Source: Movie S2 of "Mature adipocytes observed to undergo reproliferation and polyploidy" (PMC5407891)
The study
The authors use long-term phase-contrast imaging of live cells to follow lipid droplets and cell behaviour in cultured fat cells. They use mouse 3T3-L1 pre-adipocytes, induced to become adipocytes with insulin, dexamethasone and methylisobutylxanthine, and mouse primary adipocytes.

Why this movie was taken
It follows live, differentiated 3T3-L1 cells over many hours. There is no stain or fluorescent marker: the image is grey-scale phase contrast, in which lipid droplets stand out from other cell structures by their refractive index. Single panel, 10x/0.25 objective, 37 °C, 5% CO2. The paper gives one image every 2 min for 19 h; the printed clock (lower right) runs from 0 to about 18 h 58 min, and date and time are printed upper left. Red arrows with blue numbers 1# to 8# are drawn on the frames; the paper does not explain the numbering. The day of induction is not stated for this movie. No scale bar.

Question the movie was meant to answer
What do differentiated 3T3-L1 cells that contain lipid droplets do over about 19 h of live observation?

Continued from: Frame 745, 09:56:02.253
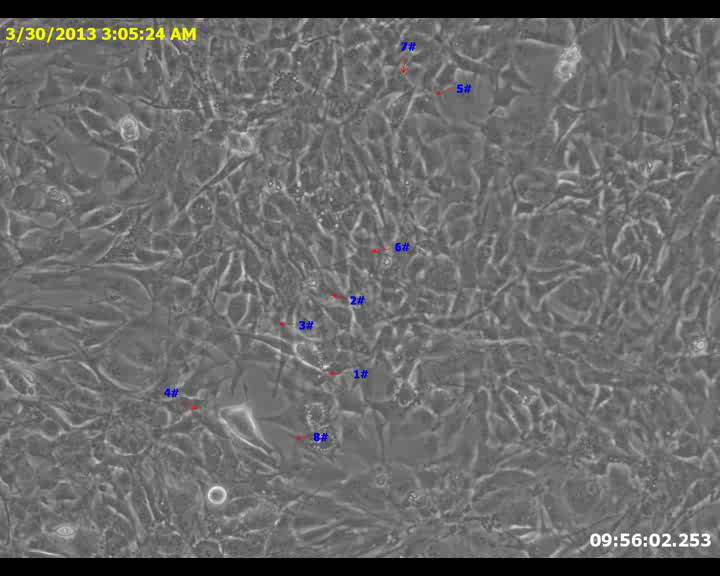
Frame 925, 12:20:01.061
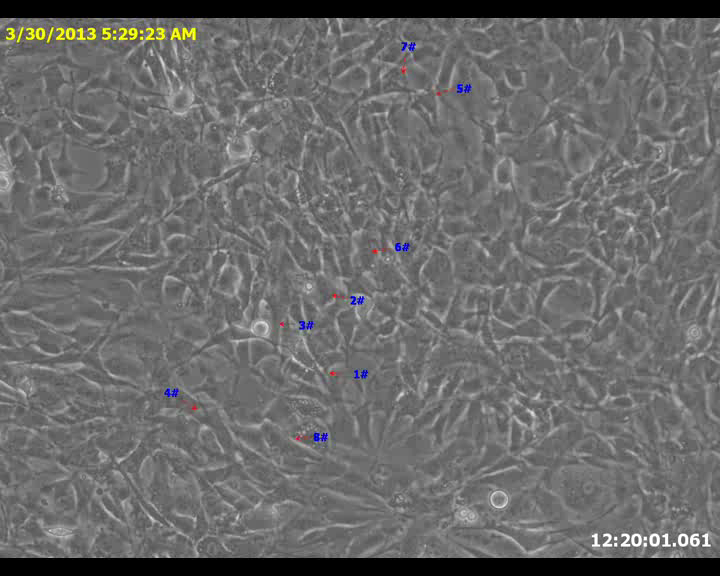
The cell below 4# divides at last: round at 596 minutes after about four hours, it pinches abruptly into two lobes at about 608. One daughter spreads by about 634, while the other stays compact beyond 644. That argues against my preference for irreversible arrest or detachment. The spindle checkpoint may have held it until APC/C finally triggered anaphase.

The angular cell between 4# and 8# may also divide. It stays contracted to 644, rounds at one end by about 654 with a second body attached, shows a bright boundary across it at 660–668, and is spread by 692. Late cytokinesis and reversible contraction both fit.

Elsewhere, cells near 7# and at the upper left become two-lobed and re-spread, and a fresh sphere left of 3# by 740 shows cycling continues. A cell by 2# stays rounded from about 652, fate unresolved.

Droplets by 8# persist, while those right of 1# lose their ring and become elongated, then sparser. Movement, focus or sharing between unseen daughters could explain this, so lipolysis is unproven.

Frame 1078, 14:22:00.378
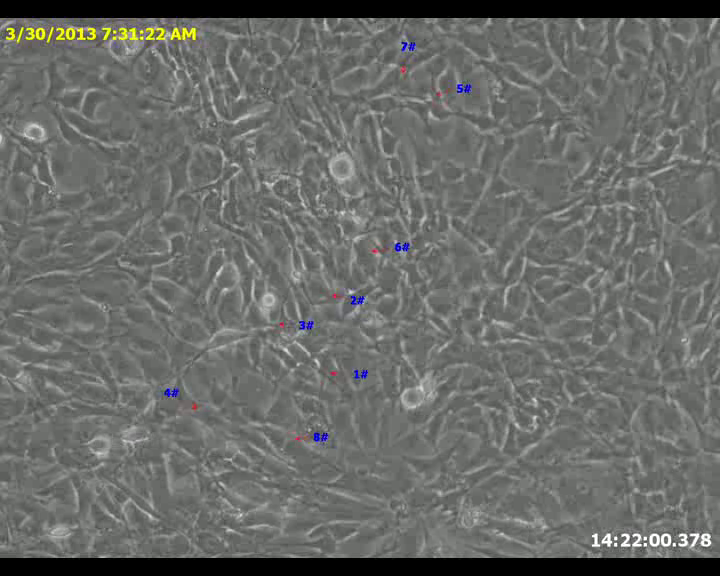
The culture keeps cycling, including beside stored lipid. Left of 3#, the cell that was spherical at 740 minutes pinches into a figure-eight by about 750 and is flat by 758, so that rounding was a quick mitosis. The cell just right of 6#, next to a droplet cluster, is round by 762 minutes, lumpy and granular at 782–800, and flat by 822. That fits division of a lipid-bearing cell, though two daughters and droplet ownership are unresolved. Its right-hand neighbour goes from round at 782 to clearly two-lobed at 800, and another cell below 5# is two-lobed at 844 and re-spread by 862. Below 4#, an oval cell at 844 has become two separate bodies by 862, probably daughters pulling apart as adhesions re-form.

Not every sphere is mitotic. A small bright one is in a different place at 782, 800 and 822, so it is probably a detached cell drifting. The small body by 2# persists without cleaving, favouring a dying cell or remnant.

Droplets between 1# and 8# are now sparse. A nearby cell rounded at 762, so redistribution or movement could explain this as well as lipolysis.

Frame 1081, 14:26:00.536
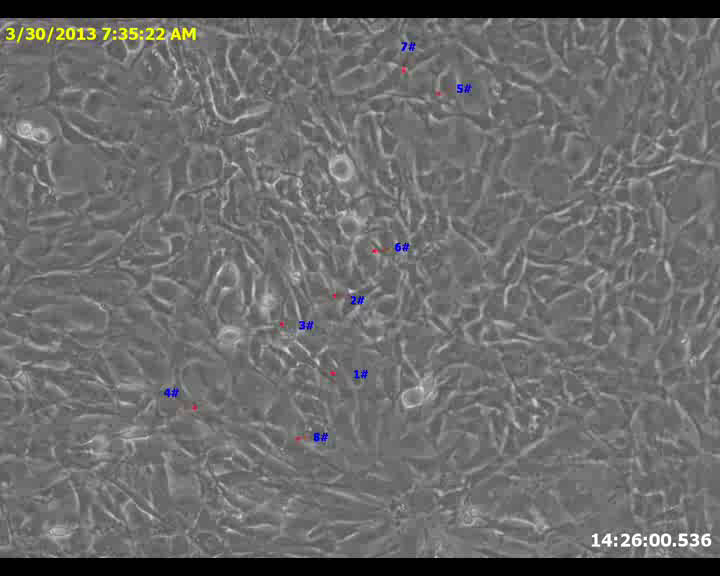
The culture captures two stages of mitosis within four minutes. The cell near the upper-left margin, spherical at 862 minutes, is two-lobed at 866, so anaphase and furrowing were probably fast once APC/C activation triggered sister separation and RhoA drove the contractile ring. The two bodies below 4# have lost most of their rounded brightness and are flattening, which supports their being daughters re-forming adhesions.

Other cells are changing shape. Up and left of 6#, a round outline now appears where refractile granules lay, perhaps a lipid-bearing cell entering mitosis, although the granules could be a neighbour's. Left of 3#, a long thin process is no longer visible and a compact oval cell lies along its former path. Retraction before mitosis would fit, but arrival of a loose cell is possible. The large sphere further above 2# and the one right of 1# remain uncleaved.

Droplets by 8# are less distinct, but so is fine detail generally, so this is not evidence of lipolysis.

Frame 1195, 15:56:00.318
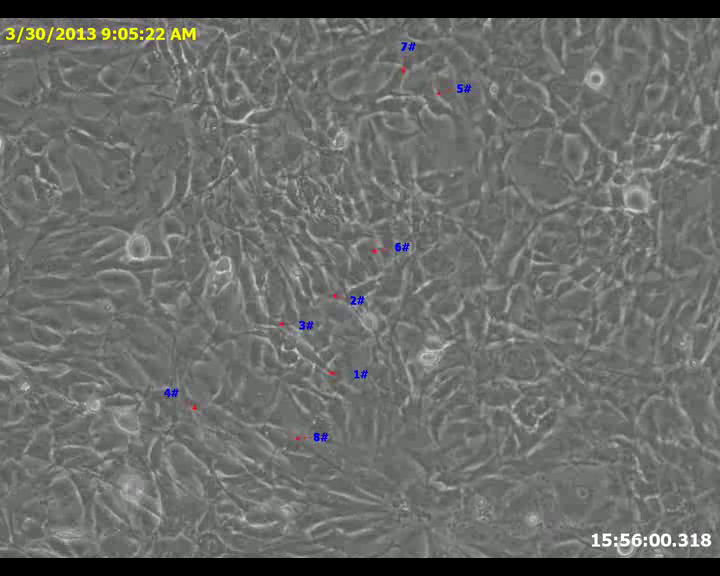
The lipid-rich region keeps dividing. The oval cell left of 3#, which I thought might be a loose arrival, is lumpy, perhaps two-lobed, at 880 minutes; a long process lies beside it by 896–910, and it flattens by 926, making premitotic retraction likelier. Droplets are then clearer between 3# and 1#, though their owner is uncertain. The suspected lipid-bearing cell left of 6# is round at 880, granular at 896 and flat by 910, consistent with division, but no daughters resolve.

The cell further left above 3# rounds by 896 and is two-lobed at 910, yet part stays bright and compact to 956; slow re-adhesion or stress could explain this. At the upper right, a cell draws in to a spiky body by 926–942 and is spherical at 956, probably as integrin adhesions release and retraction fibres hold its site.

A droplet ring right of 8# persists from 880 to 956 without clear net lipolysis.

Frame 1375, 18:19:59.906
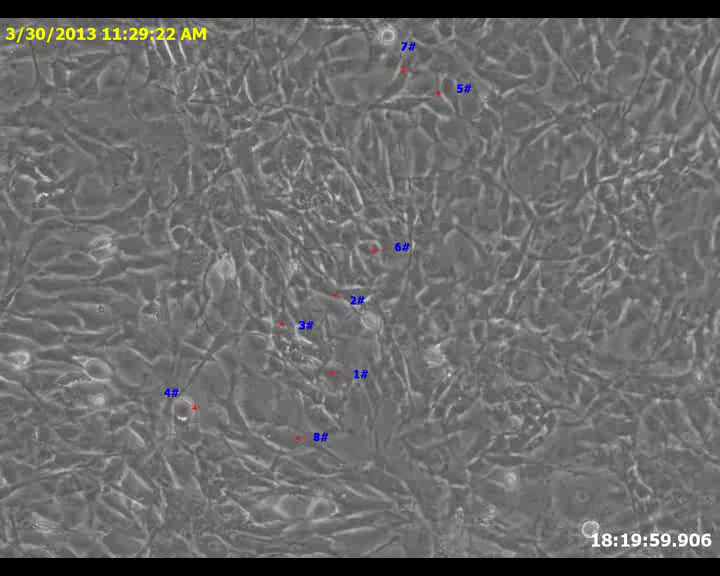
The culture keeps dividing in its nineteenth hour, with no sign of a general exit from the cycle. Below and left of 4#, a cell is spherical from about 964 to 1028 minutes, two-lobed by about 1036 and flat by 1076, so its checkpoint probably held anaphase back for about an hour. The upper-right cell, spherical at 956, and a newly rounded neighbour partition or flatten by 1004. Below 8#, a cell round from 1028 to 1076 gives two adjoining bodies by 1100, probably daughters. Up and left of 3#, another is round by about 1055 and two-lobed by 1080–1090.

Not all contracted cells follow this course. The bright body above 3# becomes a tapered oval but stays thick to 1100, making simple slow re-adhesion less likely than stress or impaired spreading. The round cell by 4# persists from about 1018 without cleaving; mitotic delay and damage both fit. Moving spheres at the top and lower right are probably detached cells.

Droplets between 3# and 1# remain clustered, while the ring right of 8# becomes elongated, favouring rearrangement over clear net lipolysis.

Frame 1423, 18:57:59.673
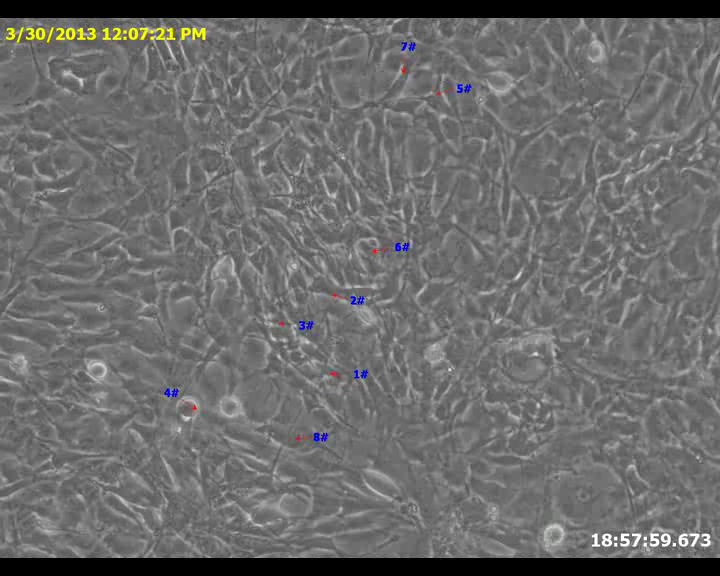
The culture is still entering and leaving mitosis as the record ends. A cell in the upper-left corner contracts by 1112 minutes, is spherical at 1120, and by 1126–1132 flattens into two parts on either side of a bright diagonal boundary, so its checkpoint probably cleared quickly and two daughters formed. The cell left of 4# becomes spherical by 1120, and one between 4# and 8# draws in at 1126 and is round by 1138, probably as Cdk1 loosens adhesions. A cell by 5# is also contracting; these outcomes lie beyond the movie.

The sphere by 7# stays put, turns lumpy at 1112 and flattens by 1120, so division now seems likelier than the detachment I suggested; the lower-right sphere still drifts. The cell by 4# has stayed round for about 120 minutes, favouring delay or damage.

Droplets right of 8# remain clustered, without clear net lipolysis. Over 19 hours, then, fat storage coexists with proliferation: the droplet-bearing cells by 1#, by 3# and left of 6# each divide with droplets retained, visibly in both daughters at 3#, and others probably do so too. How much lipid each daughter receives cannot be measured here.

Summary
This 3T3-L1 culture stores fat and proliferates at the same time, and some of the fat-bearing cells themselves divide. At the start, a minority of cells hold many small refractile droplets, probably triglyceride made at the endoplasmic reticulum, among neighbours with little visible lipid. Throughout the 19 h, cells round up, become two-lobed and re-spread, often within 20–40 minutes. Cdk1 activation probably loosens adhesions and stiffens the cortex; its inactivation then permits cytokinesis and spreading. Entry is staggered, with more rounded cells around 2–3, 4–5.5 and 7.5–9 h and again from about 16 h to the end.

Droplet-bearing cells join in: the 1# cell cleaves by 26–30 minutes, the 3# cell by 276–278 and the cell left of 6# by about 485, each with droplets visible afterward. Those left of 2# (72–100 minutes) and below 1# (568–596) probably divide too. Some cells round for hours, and a few drift or fragment. Droplet clusters shift and sometimes ring probable nuclei. By the end, obvious clusters are fewer than at the start, but fine detail also fades across the whole field.

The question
Largely answered. Droplet-containing cells stay attached, rearrange their droplets, and can round up, divide and pass droplets on. The best evidence is the 3# cell: a spread, droplet-filled cell until 250 minutes, a sphere by 254, two bodies by 276–278, and two spread daughters with droplets by 290–300. The cell left of 6# splits along a clear boundary at 485, one daughter keeping most of the droplets, and the 1# cell's daughters hold droplets from about 48 minutes, clearly in one and faintly in the other. Droplets look parcelled out unequally, but without a lipid or nuclear marker the shares cannot be measured. Many of the clearest divisions were in cells without obvious lipid, so the movie cannot show how often fat-bearing cells divide, nor whether those that did were fully committed. In OP9 cells, crossing a PPARγ threshold forces permanent cell-cycle exit through p21 (PMC8198760), so the dividing cells here may be storing lipid before that point.

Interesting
1. Visible droplet clusters become sparser between 0 and 19 h. Small bright spots fall by more than half even in a lipid-poor area, and recover slightly late on, so loss of image sharpness explains much of this; around 8# the fall is several-fold greater. Movement, dilution by division or lipolysis could add to it. Confidence that fewer are visible is high; confidence in any biological cause is low. BODIPY with a histone reporter, glycerol-release assays and an ATGL inhibitor would separate these.

2. The cell below 4# contracts from about 351 minutes, stays round, then becomes two-lobed at about 608 and spreads unevenly. It can be followed throughout, so it is the same cell. A spindle checkpoint delay of about four hours is likely, with moderate confidence. Tracking H2B and cyclin B, with Mps1 inhibition, would test this.

3. Some cells round and flatten without resolved cleavage, including the lipid-poor one left of 3# (about 115–222 minutes). Mitotic slippage could leave tetraploid cells, but an unseen division is possible; confidence is low. Higher-magnification imaging of nuclei and DNA content, with droplets labelled, would show whether slippage occurs and whether lipid load affects it.

